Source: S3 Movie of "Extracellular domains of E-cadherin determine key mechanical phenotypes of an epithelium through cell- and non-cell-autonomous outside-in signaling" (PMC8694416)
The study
The authors express E-cadherin, or chimeras with some outer extracellular (EC) domains replaced by those of cadherin-7, in S180 cells, which naturally lack cadherins, and compare the mechanics of cells and cell sheets. All constructs keep the E-cadherin transmembrane and cytoplasmic regions and carry eGFP.

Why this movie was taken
It is a dispase-based tissue stretching assay. Near-confluent cells fill a polymer channel 1 mm wide with a central constriction of 0.5 mm. Dispase, added over the middle region, cleaves cell-substrate bonds; cells outside it stay attached. Transmitted-light images, no fluorescence shown. Rows: E-cad (top), 77EEE (EC1-2 from cadherin-7, middle), 777EE (EC1-3 from cadherin-7, bottom). Dashed circles mark the areas enlarged on the right. Top: 1 image per min for 1 h, starting 5 min after dispase; middle: similar treatment; bottom: 15 min, starting immediately after dispase. No clock is printed, so rows may not be time-matched. Playback 4 frames per second; scale bar 100 µm.

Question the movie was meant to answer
How does each cell sheet behave once its attachment to the substrate is removed, and does this differ with the cadherin expressed?

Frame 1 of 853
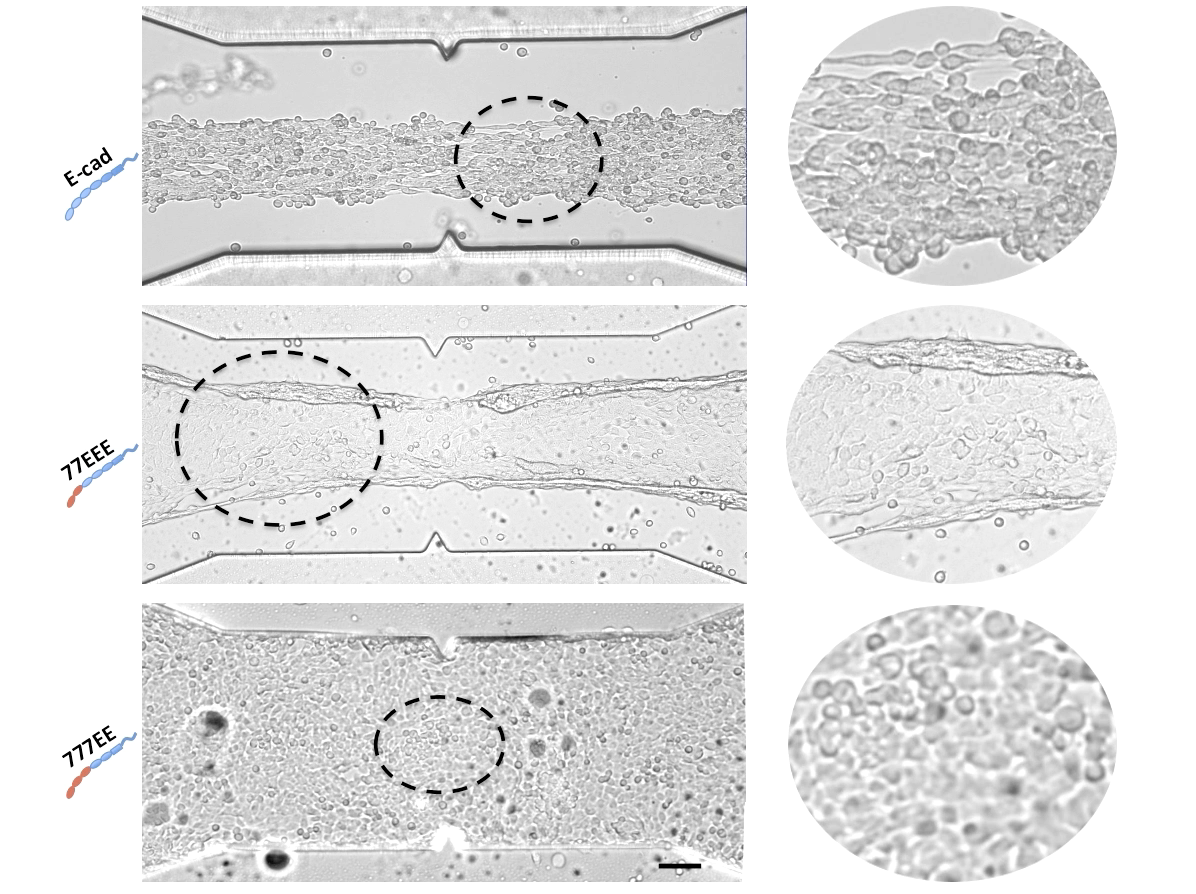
Each row is a sheet of S180 cells that adhere to one another only through the introduced cadherin. Its EC domains bind cadherins on the neighbouring cell, and its E-cadherin tail is known to link through catenins to contractile actomyosin. In an attached sheet, the substrate bears much of that tension. Dispase cuts this anchorage in the middle of the channel while the ends stay fixed, so the load shifts to cell-cell junctions. The assay asks whether those junctions can carry it, and whether swapping EC1-2 or EC1-3 changes this.

The E-cad sheet has already come off the walls and narrowed to a strip less than half the channel's width. It is still continuous, with many cells near the constriction drawn out along the channel, as expected if tension passes from cell to cell between the anchored ends. Rounded cells crowd its margins.

The 77EEE sheet has also pulled inward and is narrowest at the constriction, but its margins are gathered into thick, probably rolled or folded, cords around a thin interior of flat cells. Its junctions evidently hold too.

The 777EE cells still fill the channel wall to wall as a cobblestone layer, without alignment. Since this row starts immediately after dispase, that may reflect early timing rather than different adhesion.

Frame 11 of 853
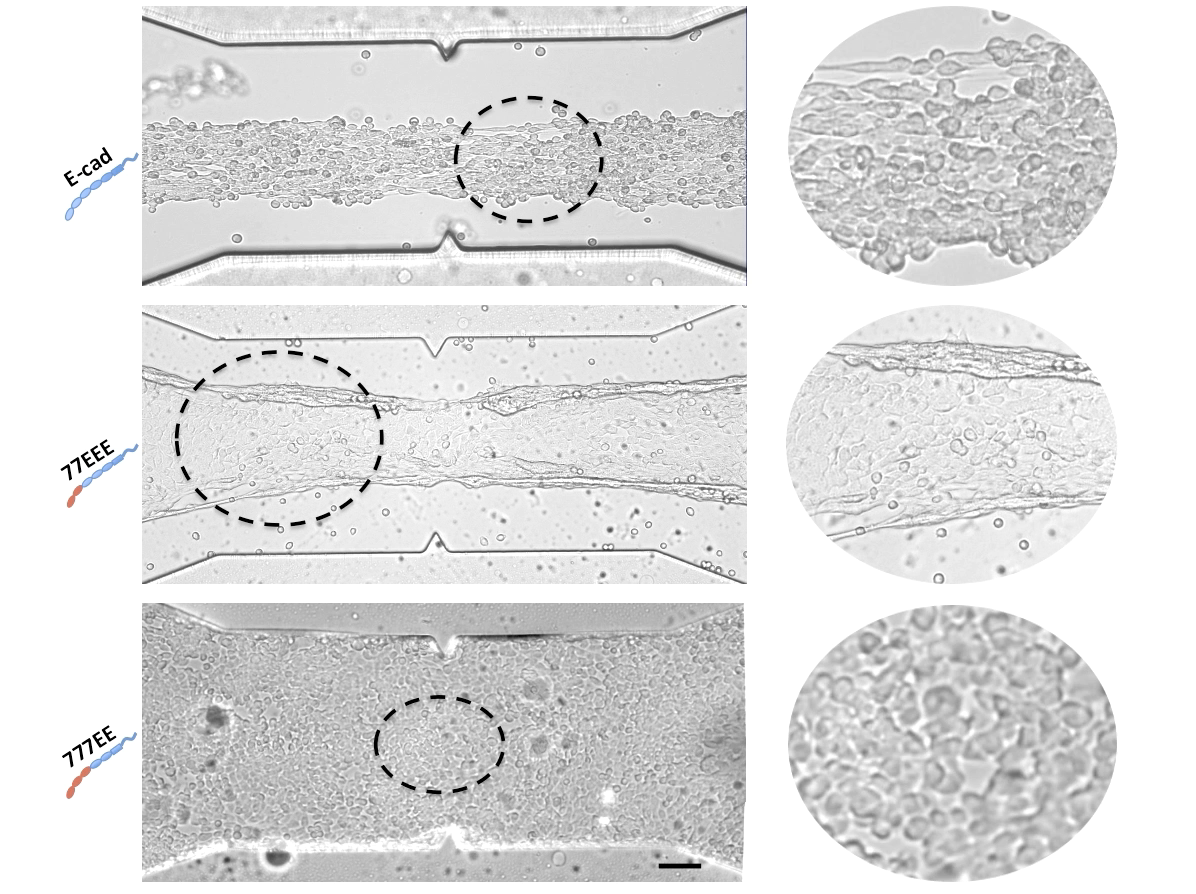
The two released sheets shift little, though the 77EEE sheet is still drawing in. The E-cad strip keeps nearly the same width, and its drawn-out cells, including the thin strand along its upper margin, remain joined while shifting only slightly. Loose round cells outside the strip move farther, as expected for cells no longer held by neighbours or substrate. The 77EEE sheet keeps its cord-like margins and thin, continuous interior, but its waist narrows by about 3% and the part beyond the constriction by about 5%, which fits contraction carried across the sheet by intact junctions. Both sheets had done most of their narrowing before this record began, and their junctions still bear the remaining tension.

The 777EE layer still reaches both walls, with no sheet-wide retraction or alignment. In the enlarged region, however, a small cell-free space has opened between cells near the middle, so contacts have begun to part locally. Focus and illumination changed too, so sharper cell outlines alone are not evidence of rounding. The change is large for one image update, and some recorded time has probably been skipped, perhaps in all rows.

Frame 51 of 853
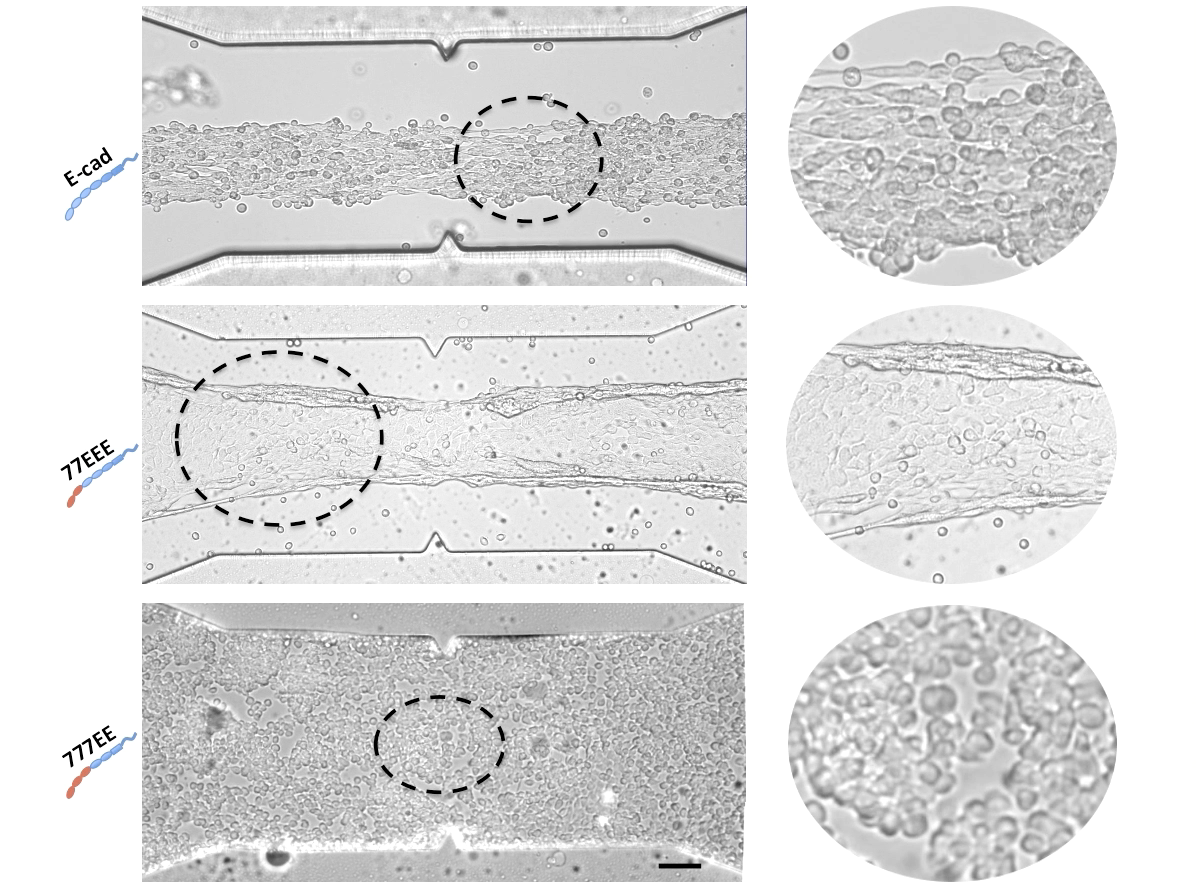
The 777EE layer has begun to come apart from within. Cells in the middle of the channel have rounded up and drawn into clumps, opening irregular cell-free gaps in the enlarged region and in several places toward the left, while the layer still reaches both walls. As dispase loosens their grip on the substrate, actomyosin tension probably rounds the cells, and many 777EE contacts give way instead of passing the load along the sheet. The gaps enlarge abruptly between neighbouring images, probably because recorded time was skipped; the small space present before lies where the main gap now is. Patchy detachment could contribute, so weaker adhesion is likely but not proven.

The E-cad and 77EEE sheets change far less. E-cad cells shift slightly but remain joined in a strip of similar width. The 77EEE sheet keeps its cord-like margins and continuous interior while narrowing by a few per cent more, so both still hold their load.

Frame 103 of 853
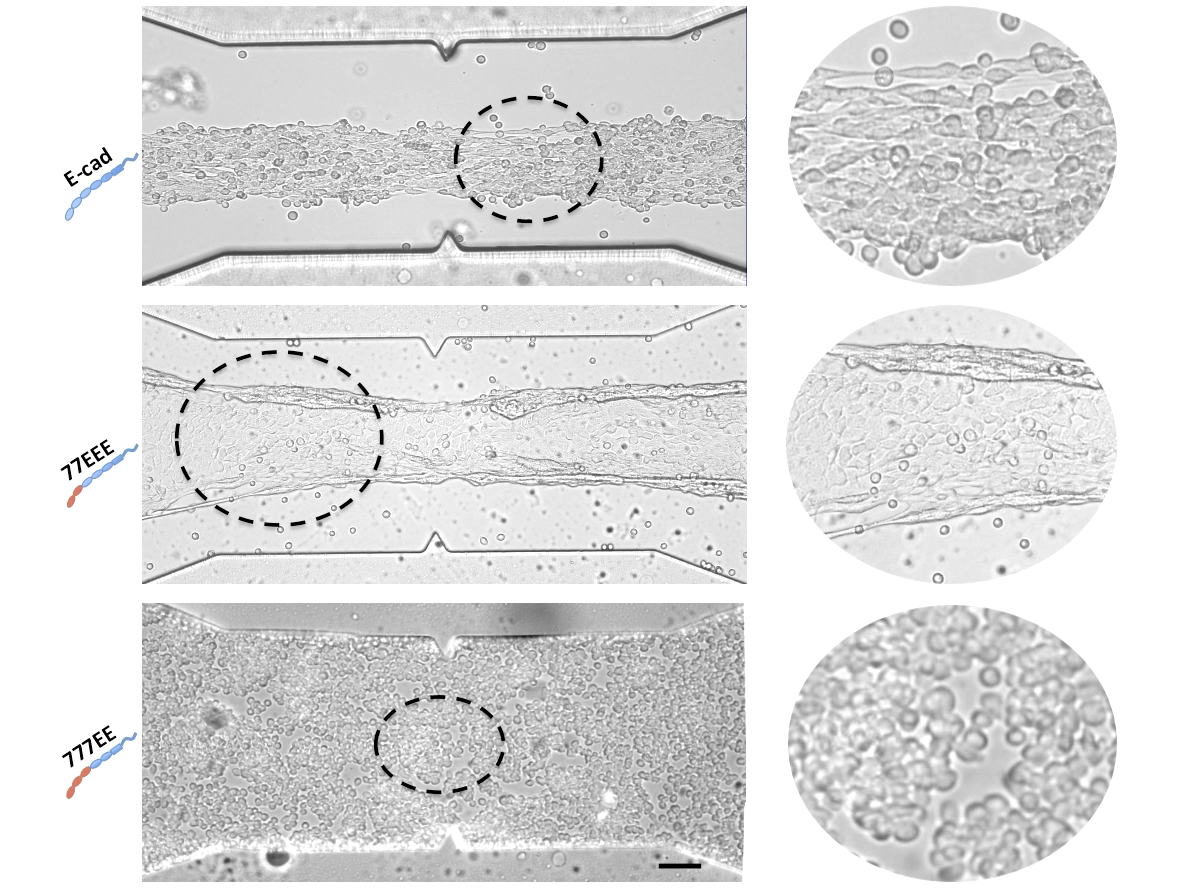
The 777EE break-up is levelling off after its fast start. In the enlarged region the cell-free spaces change shape more than total size: cells at their edges round further and pack into neighbouring clumps, while the main gap and the space beside the large central cell persist. Many cells still touch within clumps, so adhesion is not abolished. More probably, 777EE contacts hold small groups together but yield between them, so contraction gathers cells locally instead of pulling the whole layer off the walls, which it still reaches. Patchy remaining substrate anchorage could also produce this pattern.

The E-cad strip slides about one cell diameter along the channel and narrows by only about 5%. Cells in its enlarged region look somewhat more drawn out into lengthwise strands, with narrow spaces opening beside the upper strand. The strands stay joined end to end, which fits sustained tension along the channel. The 77EEE sheet keeps creeping inward, losing about 3% of its waist width while its cords and interior stay intact, so its junctions still transmit contraction.

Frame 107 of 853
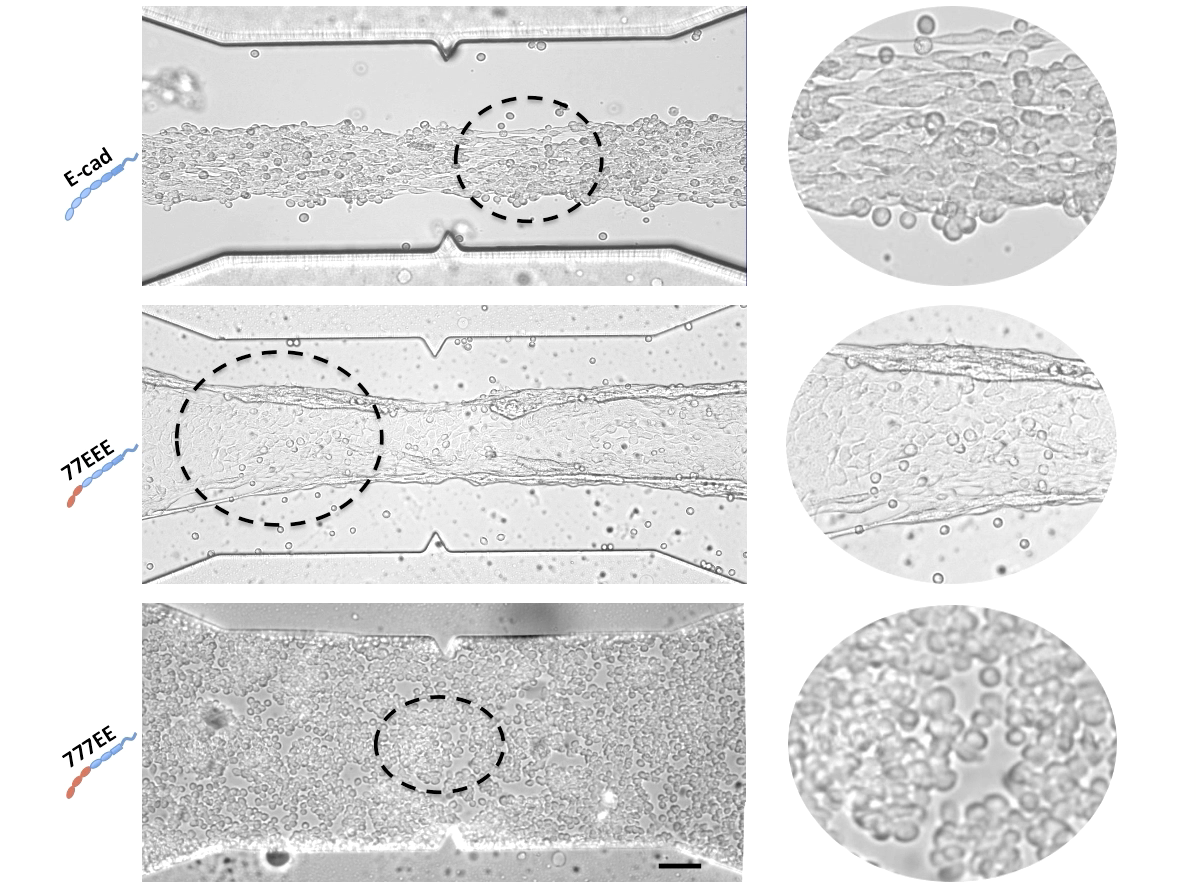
The E-cad strip makes a sudden shift without losing continuity, in one image update. In its enlarged region the cells and strands move together by about 40 µm, roughly two cell diameters, both sideways and along the channel, several times their usual step. One margin looks straighter, with a few rounded cells sitting on it singly or in a small cluster. The cells inside stay elongated and joined end to end along the channel. Cells moving as a group suggests that their junctions still couple them mechanically. A jump this large may mean that the strip came free of some anchorage along its length or at one end, though a disturbance of the medium around the suspended tissue could also cause it. The wide view shows only the usual small slide, probably because the enlarged view runs slightly ahead of it.

The 77EEE sheet and the 777EE clumps and gaps look the same. Both rows probably still show the same recorded image, so this does not show that the 777EE break-up has stopped.

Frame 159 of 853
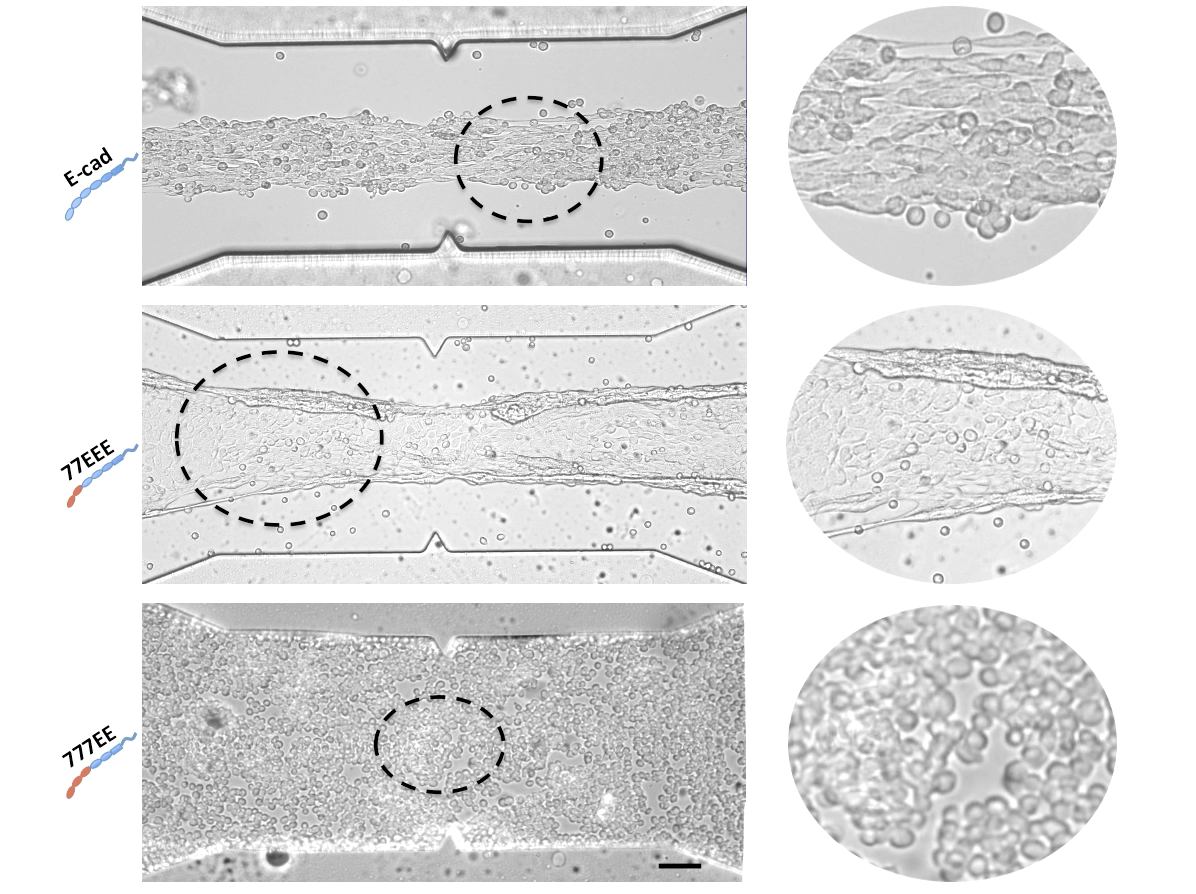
The E-cad strip is carried toward one wall in a single step, then slides along the channel. In the wide view it moves sideways by about 20–40 µm at once, evidently the same shift the enlarged view showed earlier, with almost no sideways drift afterwards. Over the whole interval its cells move about 45 µm along the channel on one side of the constriction and about 75 µm on the other, so the strip slides largely together but also lengthens slightly, and it narrows by 5–10%. A cluster of rounded cells on its margin travels with it, and the elongated cells remain joined end to end. This supports mechanical coupling through the junctions under uneven pull, although medium flow could have caused the sideways step.

The 77EEE sheet keeps its cords and continuous interior, but its waist narrows by another 4% as the upper cord moves inward, so it is still contracting slowly.

The 777EE break-up has slowed. Its main gap persists without widening, and neighbouring clumps stay packed. Gaps farther out look fainter, but changed focus or contrast prevents reading this as healing. Contacts within clumps probably still hold, with remaining substrate anchorage limiting further retraction.

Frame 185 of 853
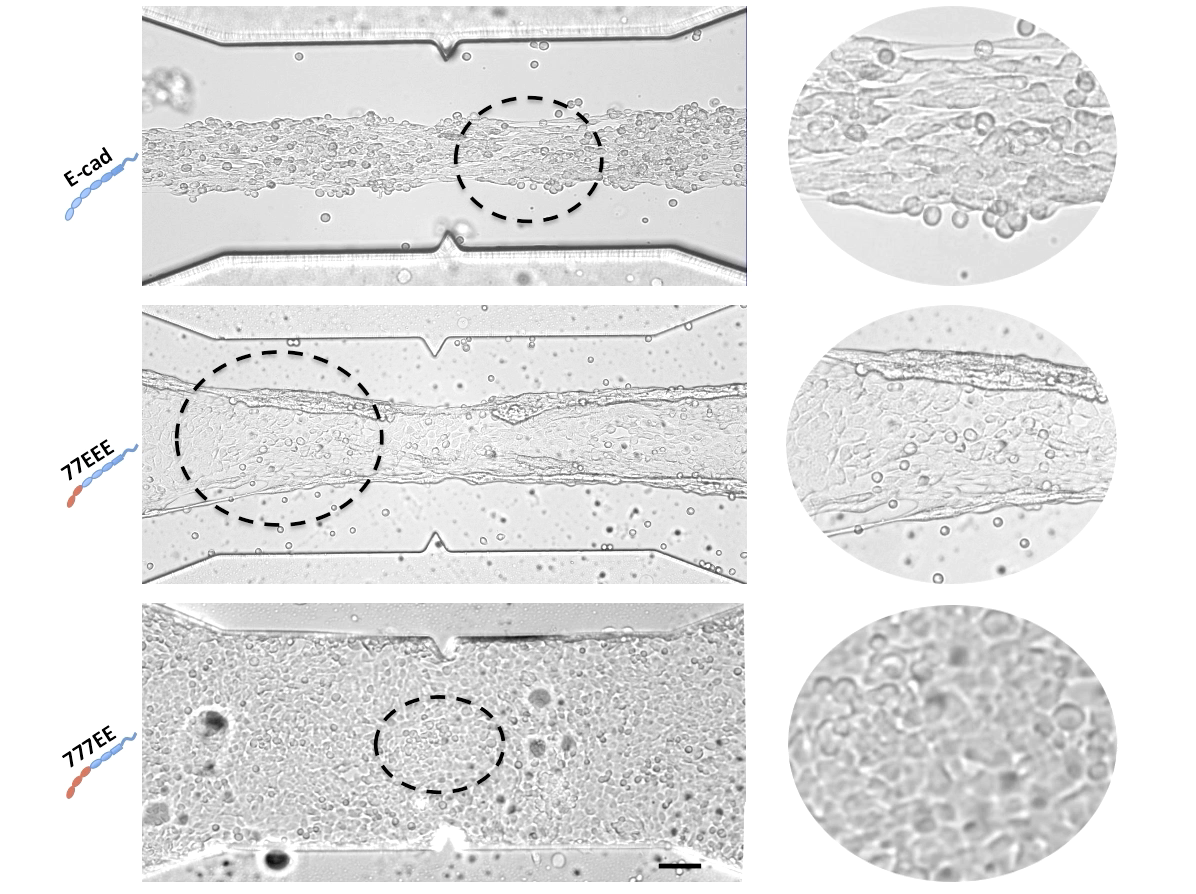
The 777EE layer has not healed. Its row appears to have restarted from an early image, because gaps across the channel vanish together and a flatter, closely packed cobblestone layer returns. The enlarged view switches back before the main panel does, which living cells could not do. Re-spreading and re-adhesion of so many rounded cells, in dispase and within so few frames, is also implausible. The intact layer should therefore be read as the state before break-up, and the slowing I described earlier may only mark the end of this short recording, not resistance by contacts or remaining anchorage.

The E-cad strip keeps sliding slightly along the channel, carrying its marginal cell cluster with it at nearly constant width. Spaces between some upper strands look a little clearer, yet the elongated cells stay joined end to end, so junctions probably still transmit tension lengthwise. The 77EEE sheet shows no visible change: its continuous interior and cord-like margins still hold.

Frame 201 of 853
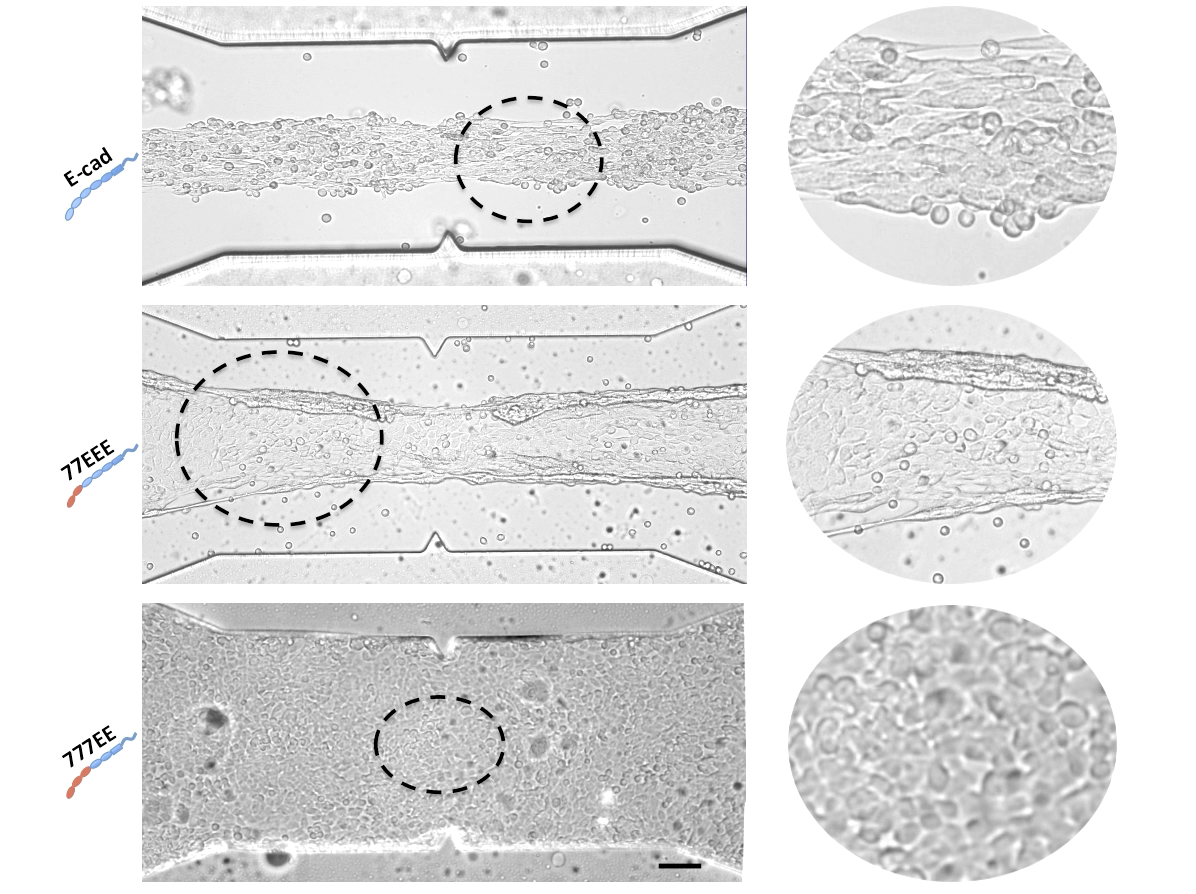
The 777EE layer is still one continuous sheet reaching both walls, with no gap, tear or alignment. Cell borders look more sharply rounded in the enlarged region, but brightness and focus changed at the same step, so this cannot be read as loosening of contacts. The same shift occurred early in the first pass, which supports a replay of this recording rather than recovery. Its intact stage probably reflects remaining substrate anchorage, because dispase has had little time to cut it, so it says little about junction strength.

The E-cad strip keeps creeping along the channel at nearly constant width. In the enlarged region, elongated cells, upper strands and the marginal cluster of round cells move together by a fraction of a cell diameter and keep their neighbours. That fits junctions still coupling the cells, though gentle medium flow could contribute. The 77EEE sheet is unchanged: its cords and thin interior remain intact, with no visible sign of junctions yielding.

